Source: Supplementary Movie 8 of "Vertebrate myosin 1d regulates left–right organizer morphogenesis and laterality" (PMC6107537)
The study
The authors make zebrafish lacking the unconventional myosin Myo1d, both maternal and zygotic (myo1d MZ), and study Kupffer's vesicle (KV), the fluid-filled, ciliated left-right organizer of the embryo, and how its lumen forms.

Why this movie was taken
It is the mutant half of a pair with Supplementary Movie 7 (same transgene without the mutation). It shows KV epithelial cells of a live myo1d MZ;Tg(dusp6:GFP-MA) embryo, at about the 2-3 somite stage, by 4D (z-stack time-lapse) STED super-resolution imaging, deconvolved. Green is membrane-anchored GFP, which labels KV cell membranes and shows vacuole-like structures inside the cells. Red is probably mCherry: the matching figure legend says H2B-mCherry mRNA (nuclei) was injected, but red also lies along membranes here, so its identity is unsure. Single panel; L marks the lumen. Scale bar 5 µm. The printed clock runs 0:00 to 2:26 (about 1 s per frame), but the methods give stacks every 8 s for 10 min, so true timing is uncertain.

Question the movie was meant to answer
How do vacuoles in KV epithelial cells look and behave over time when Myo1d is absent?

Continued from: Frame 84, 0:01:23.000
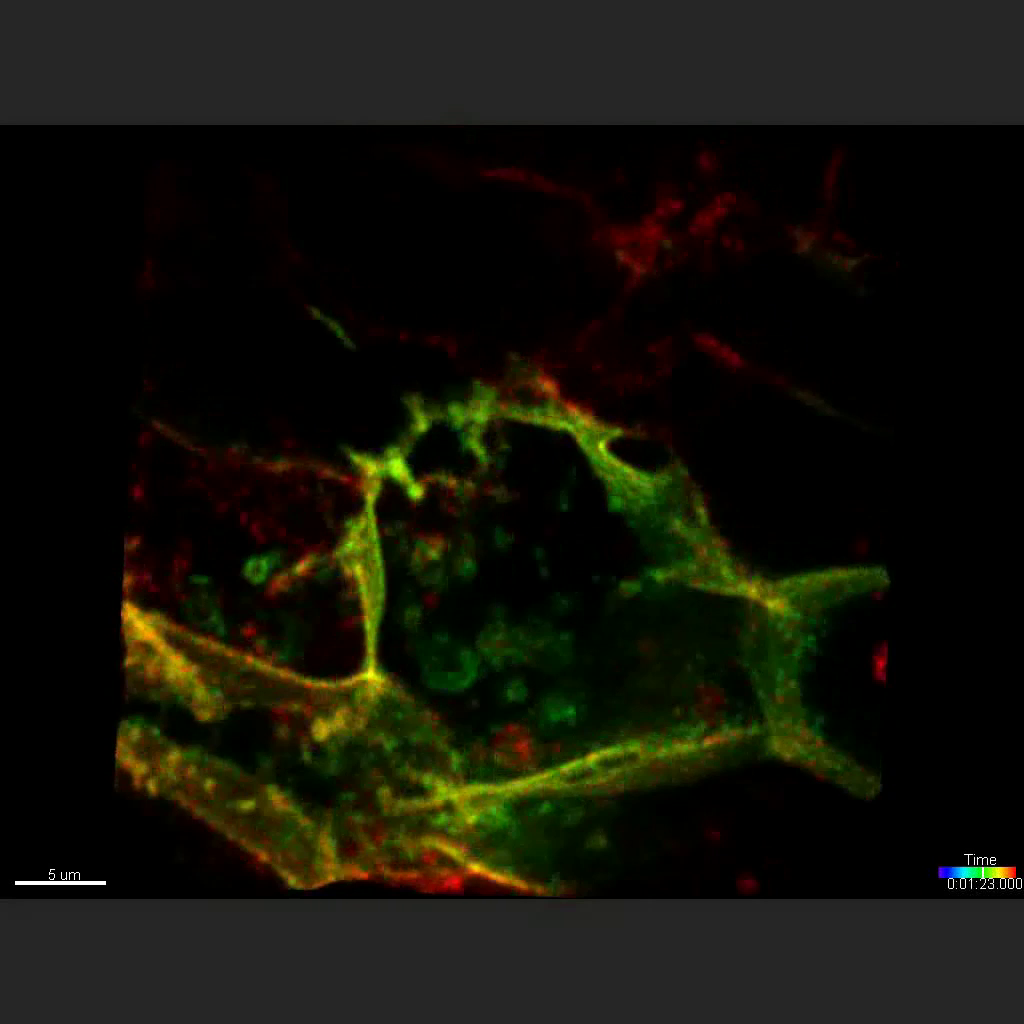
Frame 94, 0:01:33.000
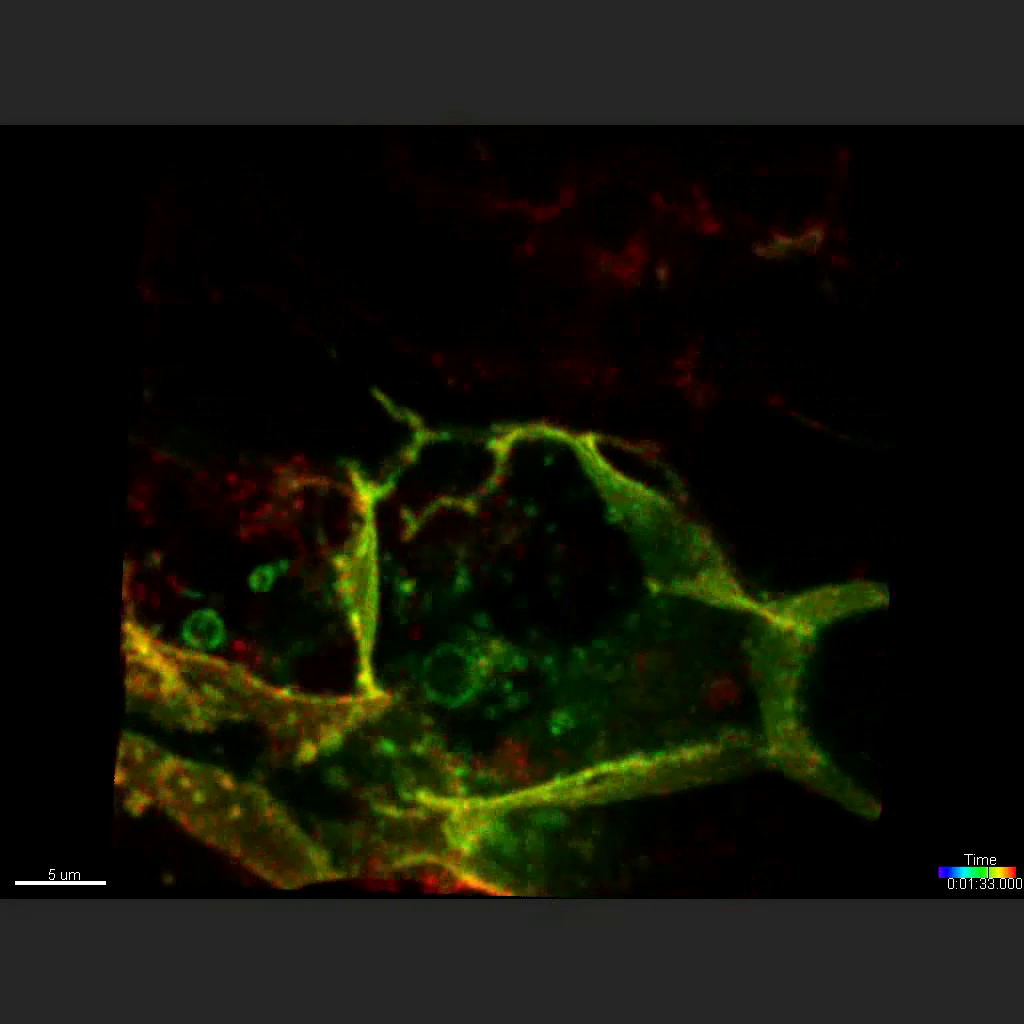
The mutant cells keep their vacuoles intact and near the same borders, with no visible delivery to the lumen. The largest vacuole regains a closed, roughly 3.5 µm rim, supporting a change in the imaged plane rather than rupture in the last interval. It shifts about 0.5 µm, no more than the lateral border or the second-label body, so it is not being driven anywhere. Puncta at its side bunch early and then scatter, again suggesting transient contacts.

In the neighbouring cell, a ring of just over 2 µm sharpens early and comes to rest against the border continuous with the cell's originally lumen-facing membrane. Its rim stays complete, so it is docked or merely overlapping, not fused. The smaller vesicle beside it remains visible and becomes paired with another, either docking or dividing, so the two no longer alternate as noted earlier. The lumen itself now shows only as a sliver of about 10 µm², so little open lumen remains in view.

At the far border, an inward membrane thread loses its link at one corner, looks isolated, then connects further along, which fits a folding sheet better than scission. A process nearly 3 µm long also becomes distinct on the outer side.

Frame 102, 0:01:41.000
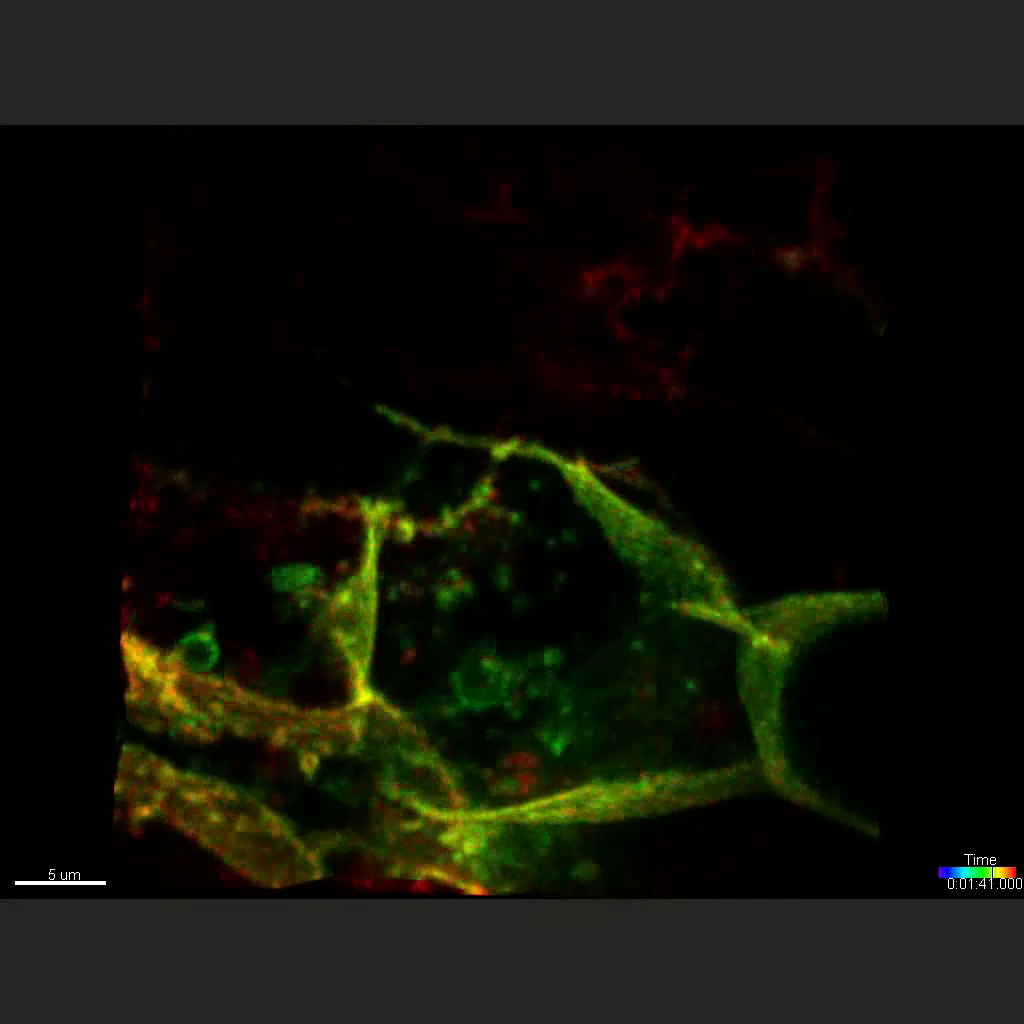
The mutant cell again displaces its largest vacuole away from the lateral border. The vacuole shifts about 1.7 µm while the foot of that border moves slightly the opposite way and the second-label body moves only about 0.7 µm, so tissue drift alone does not explain it. Its rim turns irregular as nearby puncta form a loose arc alongside. Tethering could distort the wall, as could a cut nearer its cap.

In the neighbouring cell, the 2 µm ring persists beside the border. The paired vesicles give way late to an elongated, filled profile over 2 µm long, which could mean fusion or a grazing section. A vesicle of about 1 µm carrying both labels stands apart as the membrane edge beside it recedes, perhaps after pinching off.

At the far border, the inner thread meets the end of the lateral border while the outer link dims but stays faintly visible. Membrane thus spans the gap twice, as a folded sheet or two overlapping cell edges would. A curved strand also emerges at the lateral border's foot, probably a tilting membrane sheet. No vacuole visibly opens into the lumen.

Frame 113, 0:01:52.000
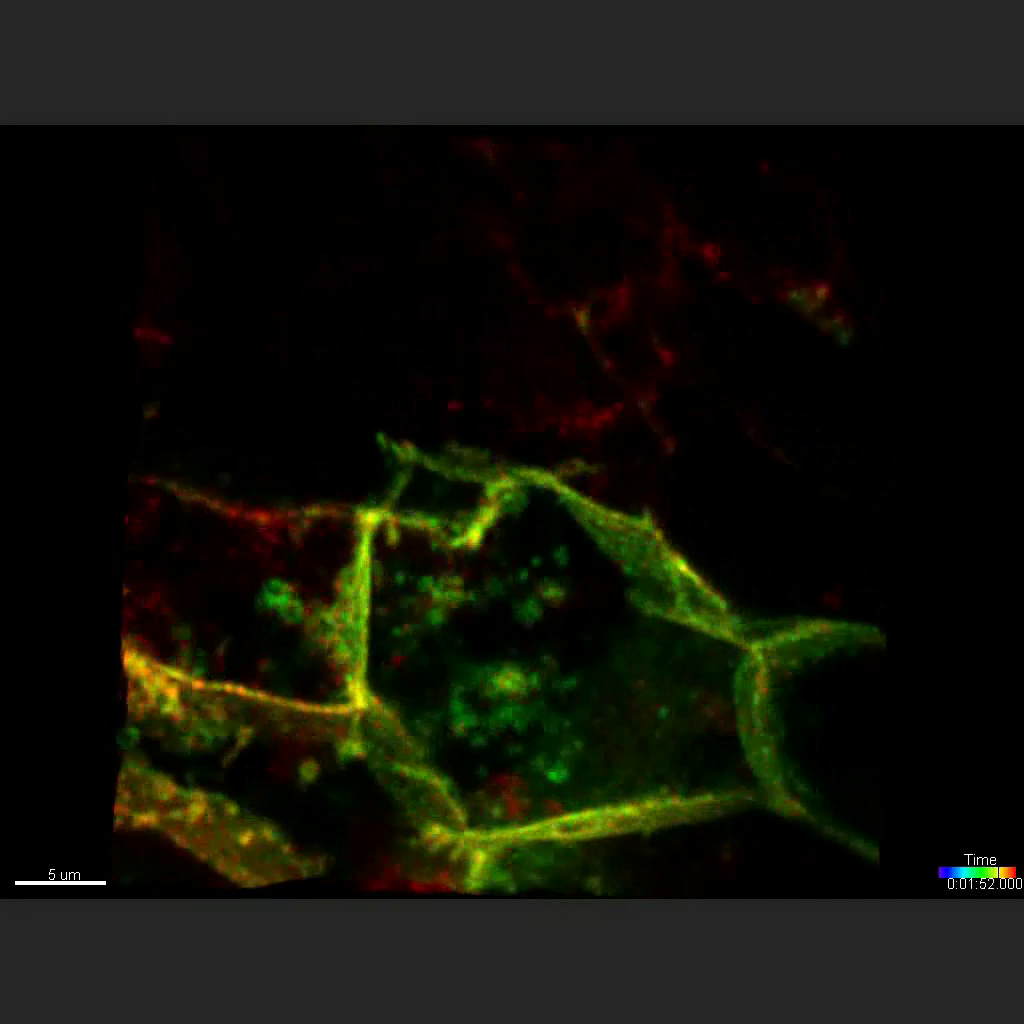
The mutant cell's largest vacuole loses its closed outline, but not by opening into the lumen. Its rim first breaks up, then a ring returns with a bright patch carrying both labels on one side. By the end the patch and a cluster of puncta dominate, with a partial rim and a small dark interior still beside them. Endosomes clustering on its wall could produce this. A cut nearer its cap is also possible, because the neighbouring cell's borders sharpen from broad sheets into thin lines, a sign that the imaged depth has changed. The vacuole's site and the second-label body shift roughly 1 µm together, so transport is not evident.

In the neighbouring cell, a small vesicle touches the 2 µm ring, which then shrinks to a smaller profile against the border and fades without visibly opening. The elongated profile rounds up, then resolves into small clustered vesicles, which argues against lasting fusion.

At the far border, the outer link brightens beside the persisting inner thread, enclosing a space about 6 by 3 µm, which supports a folded sheet or overlapping edges.

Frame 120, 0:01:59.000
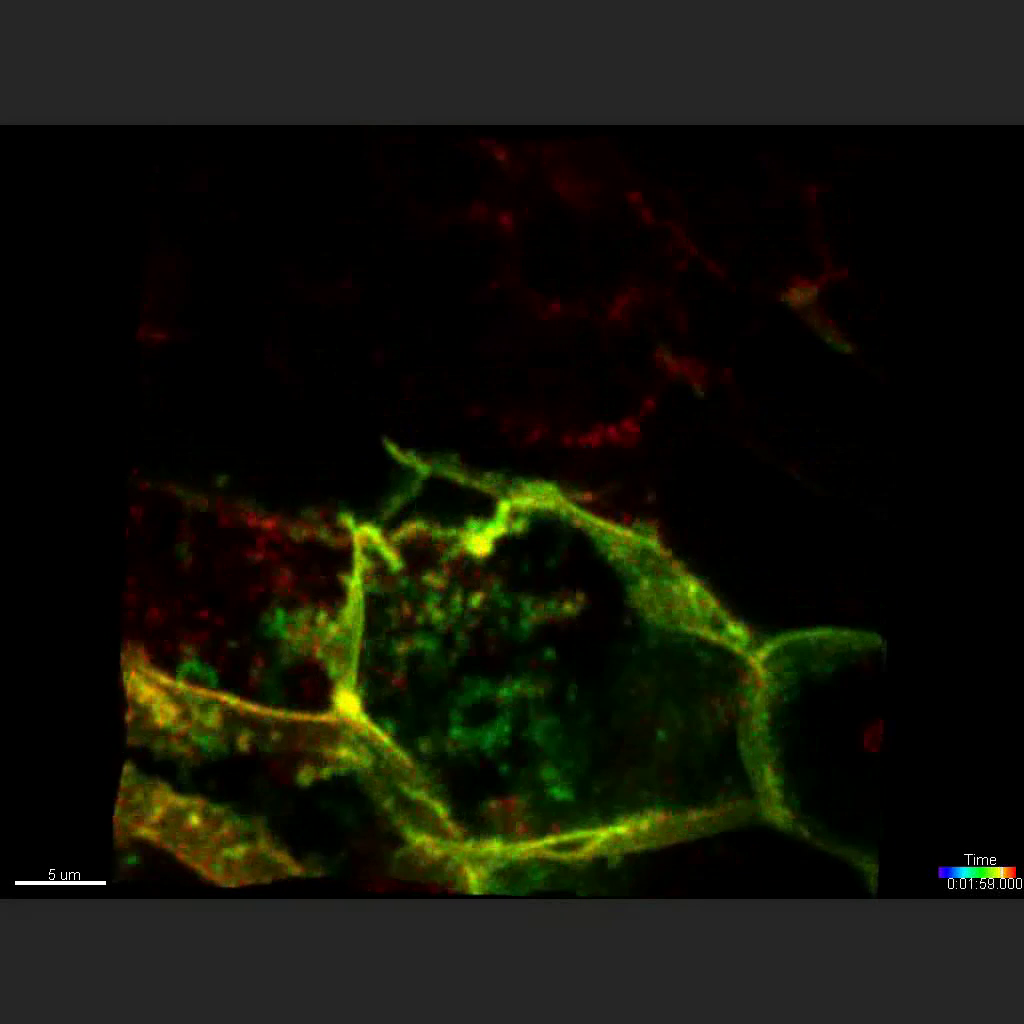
The mutant cell's largest vacuole appears to have survived the last interval: a ring just over 3 µm wide, with a dark interior and a granular wall, re-forms at the same site as the double-labelled patch disperses. That favours a changed section through its cap over fragmentation, although the wall remains uneven, perhaps studded with small vesicles. It stays near the same borders. The dark profile marked as lumen at the start has now left view, so delivery to it can no longer be judged.

Toward the far border, a few clusters of puncta give way to a dense field of tiny ones, many carrying both labels. These could be subcortical endosomes gathering, or simply a layer newly in view. The membrane there also extends a hooked branch to over 2 µm, and the inner thread's end condenses into a bright knob, so cortical folding continues.

At the lateral border's foot, the junction thickens into a bright node, and a beaded strand links it to the roughly 1 µm double-labelled vesicle I suggested had pinched off. The vesicle may therefore be tethered, or the tip of a membrane fold. In the neighbouring cell, a ring of about 2 µm becomes clear beside the border without merging.

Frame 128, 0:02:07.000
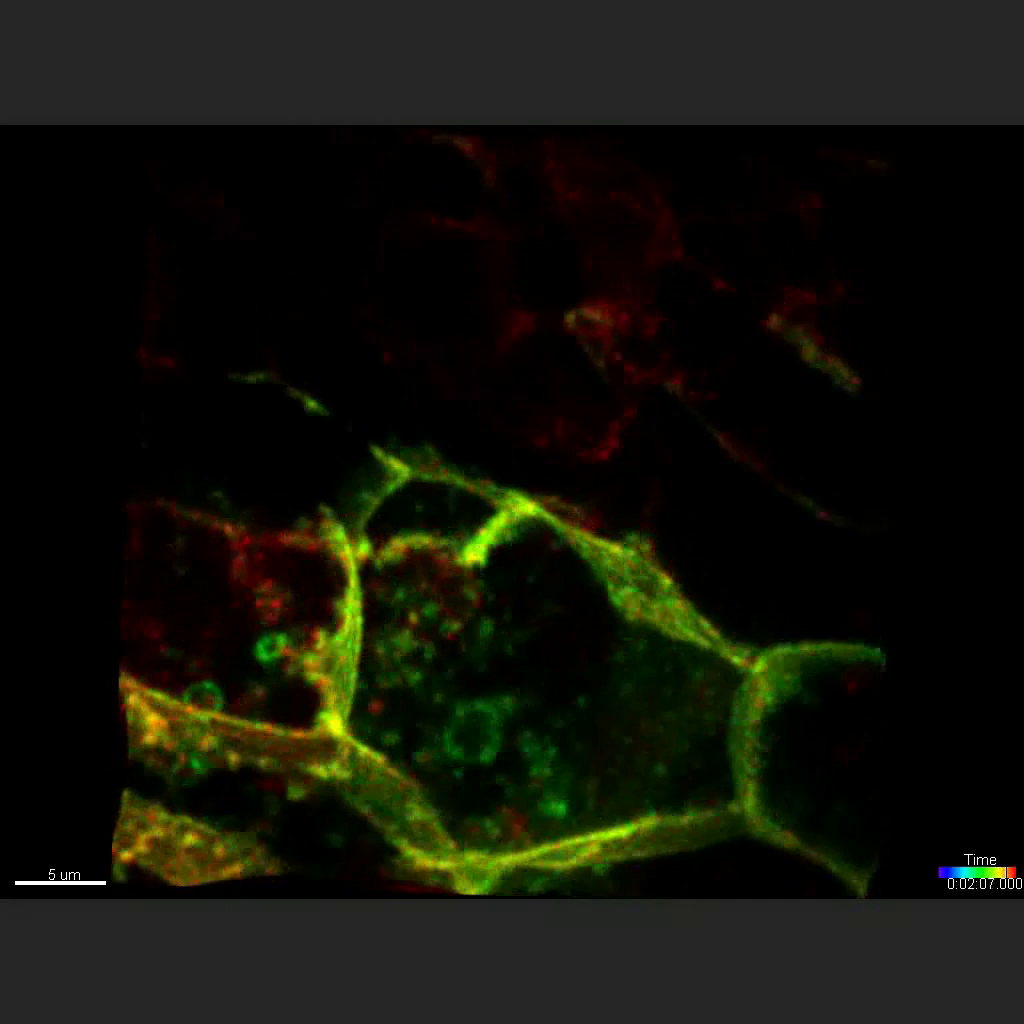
The mutant cell's largest vacuole stays intact. Its patchy wall becomes a thinner, more continuous ring just over 3 µm wide around a dark interior, which further weakens the fragmentation reading. It shifts just over 1 µm, and the foot of the lateral border moves as far in a similar direction, so tissue drift can account for its motion. The dense field of puncta toward the far border thins, either dispersing or leaving the imaged depth.

In the neighbouring cell, a diffuse membrane-GFP patch beside the lateral border resolves late into a ring of just under 2 µm. This could be a vacuole inflating or vesicles fusing, but a grazing cut giving way to a deeper one fits equally well, because new membrane fragments also appear outside the cell. The existing 2 µm ring moves with its border, resting against it without merging.

The hooked branch shortens to a stub and the inner thread's knob spreads into a thick strand, so cortical folds remain changeable without Myo1d.

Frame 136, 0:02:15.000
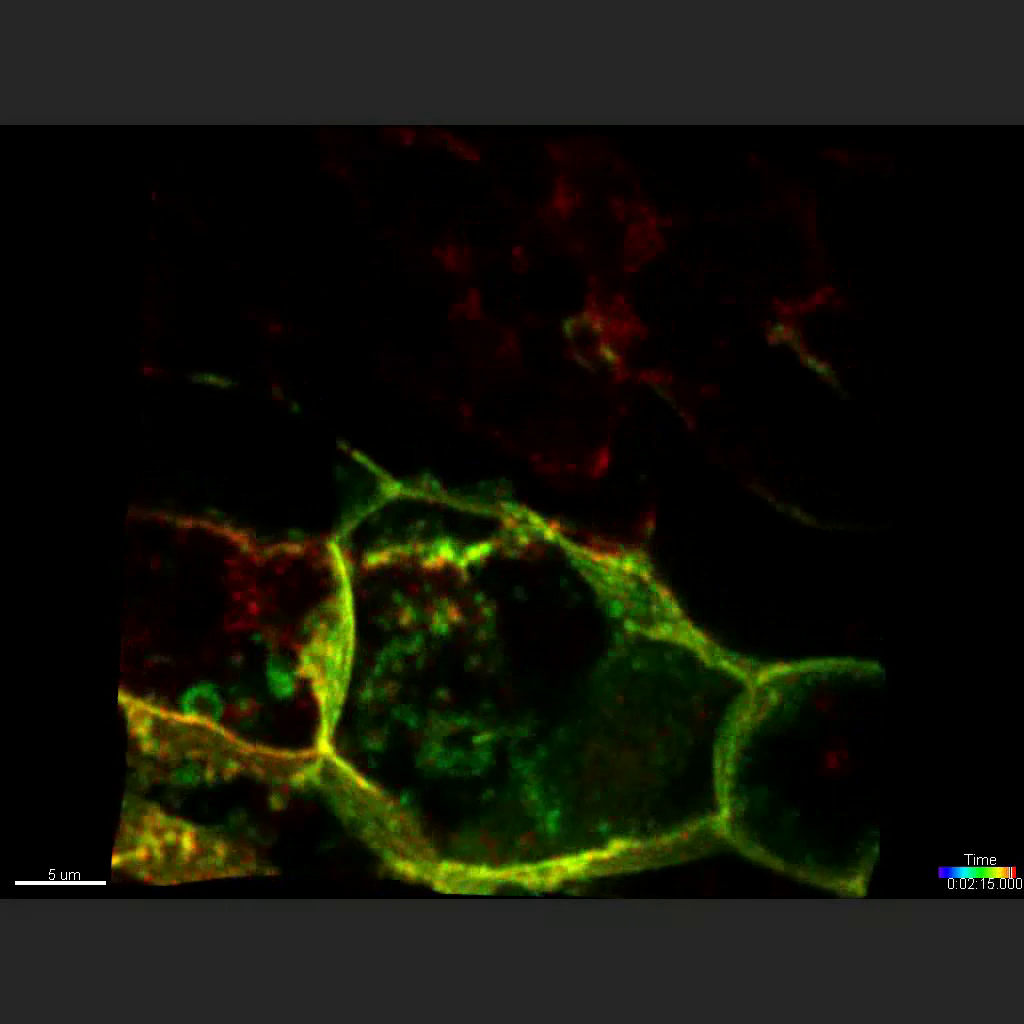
The mutant cell's largest vacuole moves just under 1 µm in the same direction as the foot of the lateral border, which shifts about 1.2 µm, so tissue drift accounts for it. Its thin ring turns uneven, closes cleanly again midway, then becomes a thick, patchy, flattened outline about 4 by 2.5 µm. Deformation would have had to reverse within the interval, so a cut nearer its cap is likelier, perhaps with small vesicles crowding the wall.

In the neighbouring cell, the ring beside the lateral border elongates to over 2 µm and briefly looks two-lobed, then ends as a compact, filled profile. Two vesicles fusing or dividing could produce this, as could a shifting section. The other 2 µm ring stays in contact with the border beneath it throughout. Its lower rim merges with the border line midway, but the nearly complete ring returns, so it may be docked there, and no lasting fusion is visible.

At the far border, the thick inner strand swings into a beaded line reaching toward the lateral border, its outer link weakening. The outer process lengthens to nearly 4 µm and points toward membrane fragments, so it may be part of a tilted cell border rather than a protrusion.

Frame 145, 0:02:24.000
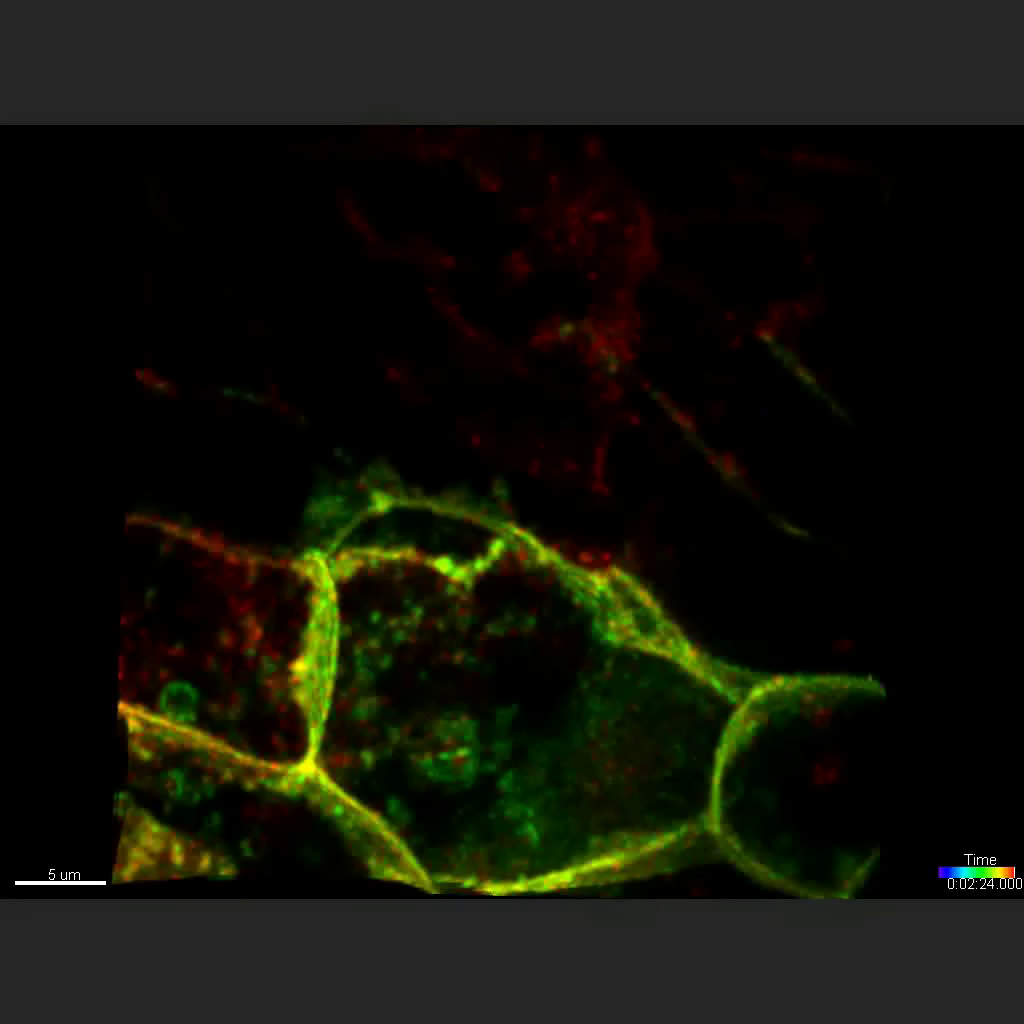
The mutant cell keeps its largest vacuole in place to the end of this interval. Its site moves just under 1 µm and the foot of the lateral border about 1.2 µm in a similar direction, so nothing suggests transport. The flattened outline becomes a rounder, granular patch about 3.5 µm across, probably a cut through its studded cap, since nearby broad membrane sheets also thin to lines.

In the neighbouring cell, the compact profile resolves into two small vesicles, then one, which vanishes away from any visible opening. The earlier two-lobed shape was therefore probably two vesicles lying together; whether they then collapsed or left the imaged depth is unclear. The 2 µm ring dims briefly and returns beside its border.

At the far border, the beaded strand connects first to the lateral border's end, then to the outer border, closing off a space nearly 10 by 3 µm. Its alignment with the neighbour's border suggests a true cell boundary, perhaps with another cell's edge overlapping, rather than cortical ruffling as I proposed. The outer process gives way to diffuse membrane, again fitting a tilted sheet.

Vacuoles thus persist without Myo1d. With the lumen out of view, this interval cannot show whether any is delivered.

